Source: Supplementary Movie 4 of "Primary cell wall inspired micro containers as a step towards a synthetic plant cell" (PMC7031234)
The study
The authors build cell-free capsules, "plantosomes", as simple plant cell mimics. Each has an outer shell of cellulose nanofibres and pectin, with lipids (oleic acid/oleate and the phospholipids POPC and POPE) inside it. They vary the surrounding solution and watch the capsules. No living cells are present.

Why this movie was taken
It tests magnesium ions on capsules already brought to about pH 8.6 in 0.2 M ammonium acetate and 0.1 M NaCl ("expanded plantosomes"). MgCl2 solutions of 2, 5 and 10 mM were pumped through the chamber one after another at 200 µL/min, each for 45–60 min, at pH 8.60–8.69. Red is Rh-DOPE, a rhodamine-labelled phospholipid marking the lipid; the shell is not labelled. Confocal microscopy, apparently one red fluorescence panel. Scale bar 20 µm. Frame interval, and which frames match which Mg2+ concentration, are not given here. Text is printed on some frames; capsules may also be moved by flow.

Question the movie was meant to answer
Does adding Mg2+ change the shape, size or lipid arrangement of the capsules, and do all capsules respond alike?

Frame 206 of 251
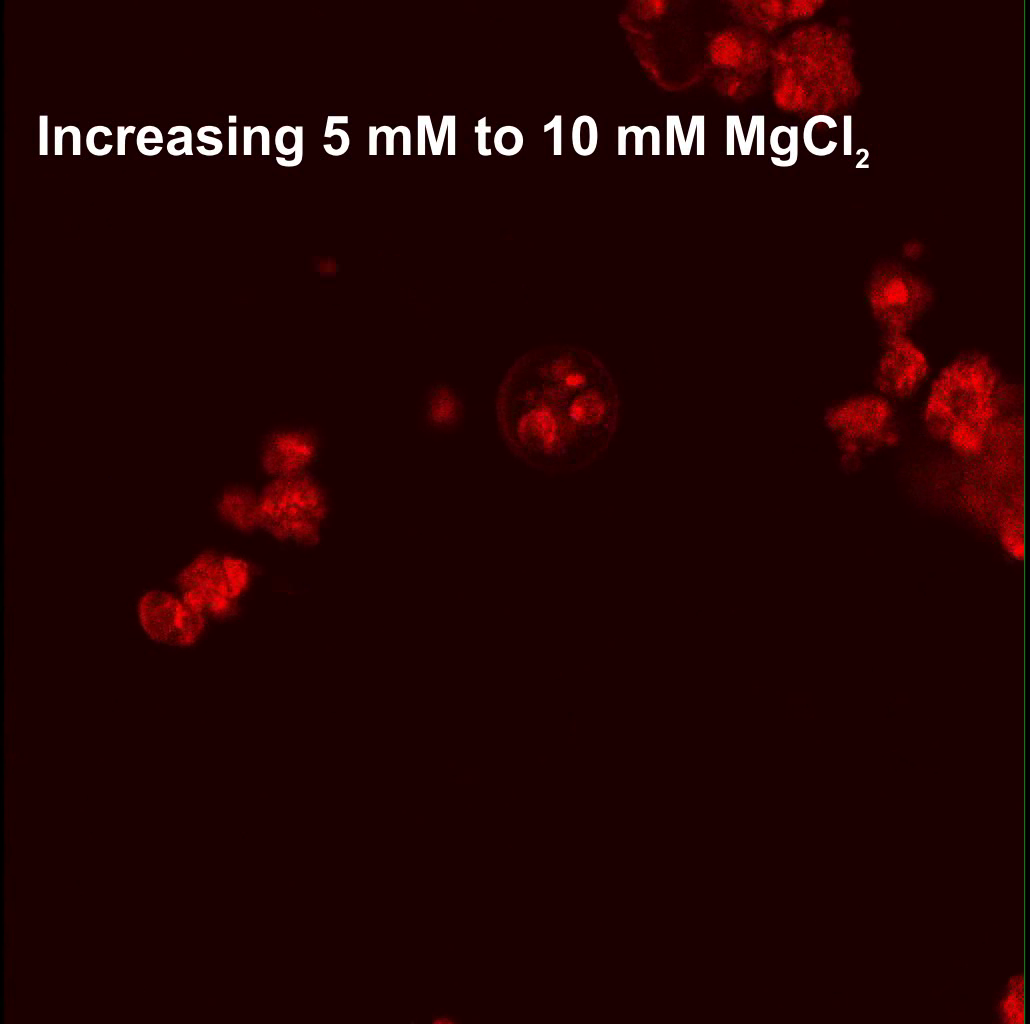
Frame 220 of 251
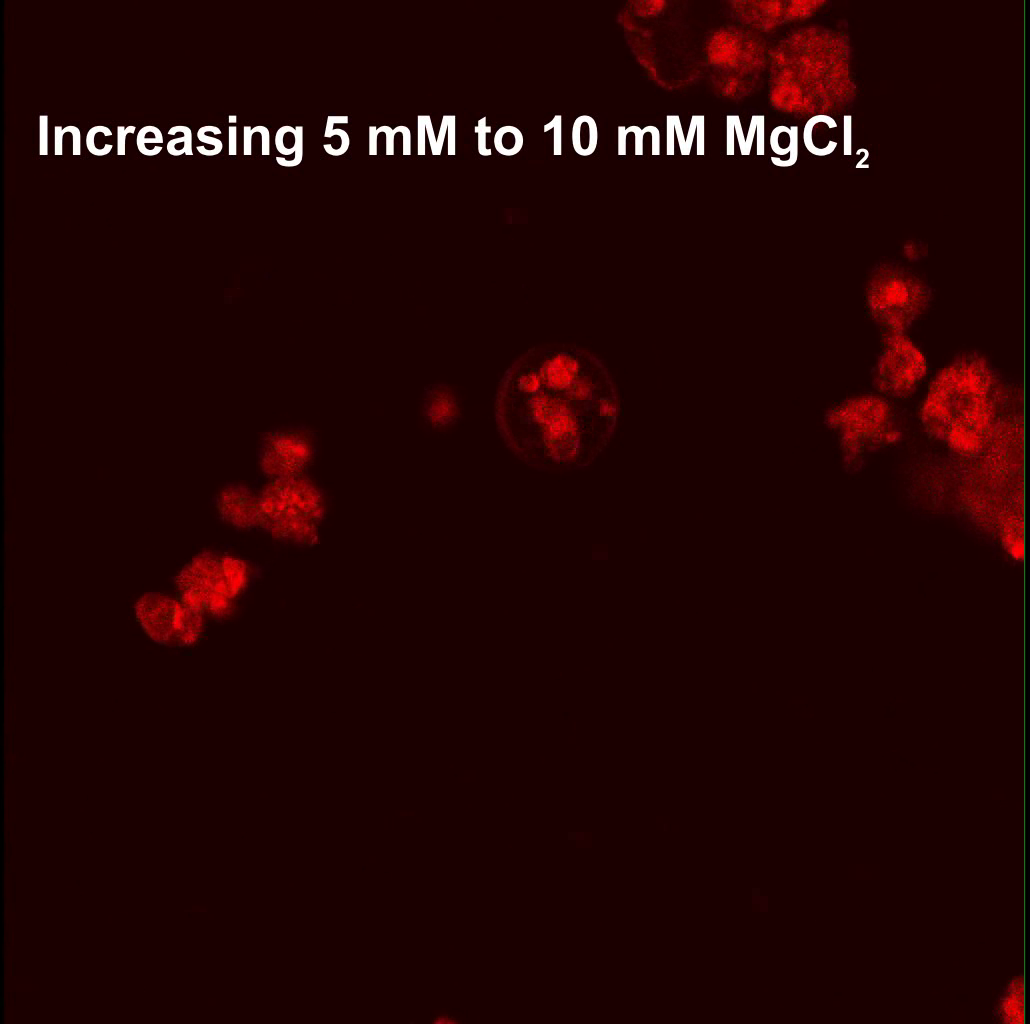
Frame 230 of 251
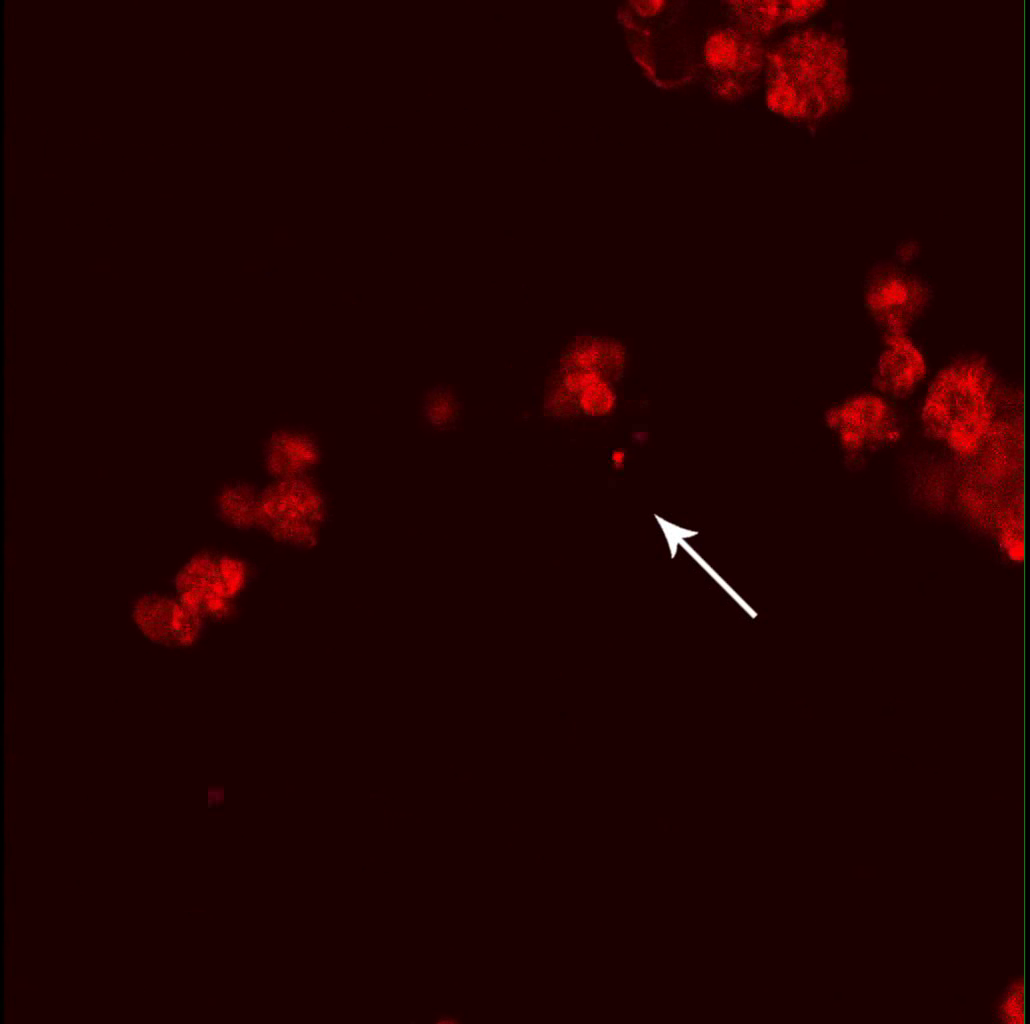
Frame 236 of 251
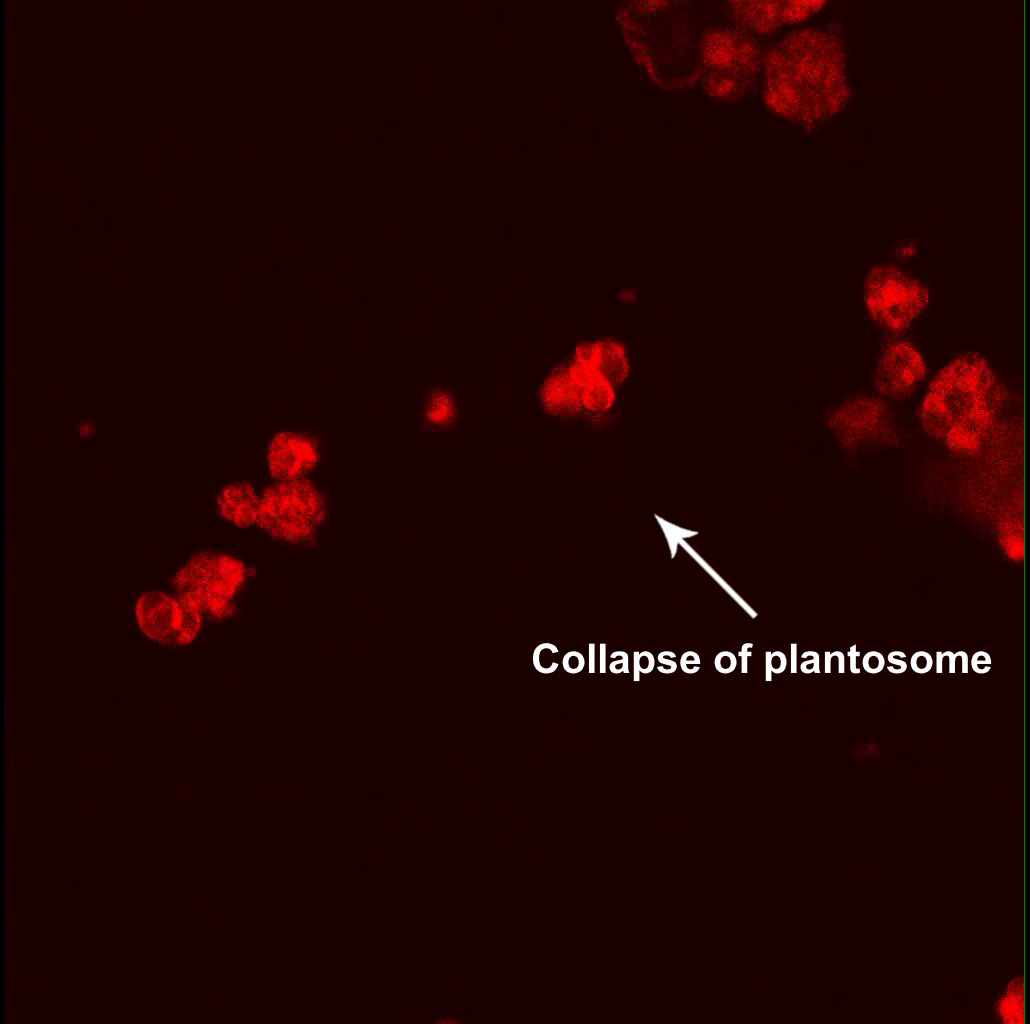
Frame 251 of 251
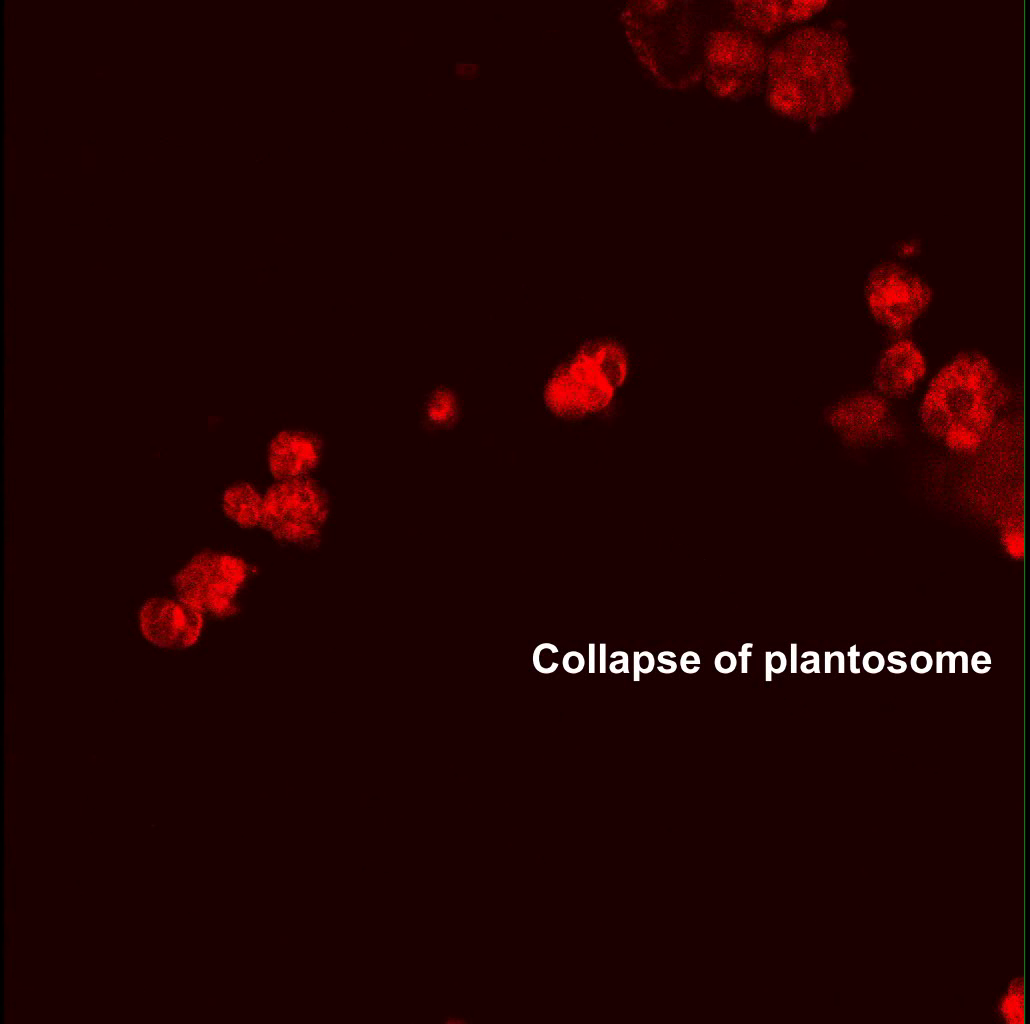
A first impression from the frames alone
A bright lipid body sits near the boundary on the side to which the capsule collapses one frame later. Seen: in frame 222 the lipid bodies form a granular central clump. By frame 229 they are dispersed again, with one bright body close to the boundary. In frame 230 the boundary is gone and the new cluster is centred close to where that body lay. Established: divalent cations can make anionic membranes adhere, and contact can precede hemifusion or rupture. Inference: Mg2+-promoted contact between an inner body and the boundary could have nucleated the failure. That would make the trigger a random encounter, which would explain a late, sudden collapse without gradual shrinkage. Bodies came near the wall many times earlier, so this may be coincidence.

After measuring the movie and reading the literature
Lipid blob lingered at wall before capsule collapse
In the one artificial plant-cell capsule filmed collapsing in magnesium, a large lipid blob lay close to the wall for about six frames and the collapsed lump ended up near it, but a single event cannot show whether the blob caused the collapse.

The test that would decide the cause, many collapses scored for contact against time to failure plus capsules without inner bodies, cannot be run: one collapse is filmed, in one capsule (1 of 1), and none of the three other movies has Mg2+.

The capsule is a lipid boundary inside an unlabelled cellulose-pectin wall, holding bright lipid bodies that tumble for over a hundred frames and then end as one lump. The first reader proposed that a body touching the boundary set this off.

The description holds. In frame 222 the bodies form a central clump; in 229 they are dispersed with a large one near the upper-right boundary; in 230 the boundary is gone and the lump lies 1.0 µm from where that body was. Neighbours did not move and focus did not change at that step.

The reader missed that a body of similar size had been near the wall since frame 224. For bodies this large, an edge within 6 px of the outline occurs in 6 of 123 frames, five of them in 224-228, when no gap from the rim can be resolved. Mean distance over the last six frames is the lowest of 118 windows.

Much counts against reading this as cause. I chose the score after seeing the event. Frame 229 alone is ordinary. A segmentation-free score shows a nearly equal, harmless episode around frames 157-162. The body slid through 47°, lay 36-58° off the collapse direction in 225-228, and its gap had widened in 229. A lobe remains near its position in 230-231, so no merger with the boundary is seen. Bodies favour that side throughout, and the outermost one lies within 15° of the collapse direction in 24% of frames.

The lump lies partly outside the former outline (22% of its area) and stays there for 20 frames while fragments move away. I infer that the capsule was held on that side, but no anchor was visible beforehand. The capsule also wobbled in the last two steps, yet a larger jump at frame 122 was harmless.

The paper reports that Mg2+ collapses most capsules and that merged vesicles roam inside survivors; contacts and collapse direction are not examined in what I read. The nearest known result is calcium-driven fusion followed by bursting of giant vesicles. Only the coincidence in this one walled capsule is left as new.

Commitment: observation confirmed; cause untested. Chance Mg2+-driven failure is most likely (60%), contact nucleation 15%, mechanical failure 15%.

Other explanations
1. Mg2+-promoted body-wall contact nucleated failure (about 15%). For: large-body residence in 224-228 unmatched in 123 frames; lump near the body; divalent ions make anionic membranes adhere and fuse, sometimes followed by bursting (PMC13507246). Against: 1 of 1 event and a score chosen after seeing it; body off the collapse direction by 36-58° during 225-228; gap widening at 229; no visible merger; a nearly equal annulus score around 157-162 was harmless; clustered cargo may end near its largest part whatever the trigger. Contacts above or below the section are unseen.
2. Mechanical or flow-induced failure (about 15%). For: the fitted centre moved 2.4 px (227-228) and 5.1 px (228-229) against a median step of 0.47 px while neighbours were still. This could also have brought body and wall together. Against: a 6.6 px jump at 121-122 had no consequence. Apparent bottom flattening at 229 disappears at a lower threshold.
3. Capsule lost by detachment or defocus, not collapse (under 5%). Against: the rim did not return after refocusing at 236, the contents compacted, and fragments appeared in 230-232.

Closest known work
Nearest: PMC13507246 (opened, passages): 5 mM Ca2+ drives adhesion and fusion of anionic DOPE-rich giant vesicles followed by bursting. Same: divalent ion, contact then rupture. Differs: Ca2+, phospholipid, contacts between separate vesicles, no wall.
PMC7031234 (source, opened): same movie; reports collapse and freely moving giant inner vesicles; no contact timing or side.
PMC8188222 (opened, passages): charged giant vesicles collapse through pore expansion, and internal structures can leave through one macropore. Differs: electric or detergent trigger; Ca2+ stabilises there.
PMC13108542 (opened, passages): Mg2+ adheres neutral small vesicles to anionic giant vesicles. Differs: reversible adhesion; no rupture in the passages read.
PMC4284475 (opened, passages): myristoleic acid (20-25 mM) precipitates above 4 mM Mg2+. Differs: bulk measurement.
PMC4802160 (abstract only): Mg2+ stability of fatty-acid protocells.
Left as new: only the timing and position coincidence in one walled capsule.

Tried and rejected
Gradual shrinkage before failure: none. Outline flattening at the bottom in 229: threshold artefact of a faint rim. Capsule jump as a warning sign: a larger jump at 121-122 did nothing. Anchor or bright patch at upper right, sought in low-percentile projections: no clear external anchor, which also weakens my own inference that the capsule was held there. Early frames show a faint outer contour on the right side, but it faded by about frame 95 and cannot be linked to the failure. Intensity sums (628 to 522 thousand, 229 to 230) were not read as lipid loss because the cluster is out of focus in 230. Contacts before frame 107 were not scored.

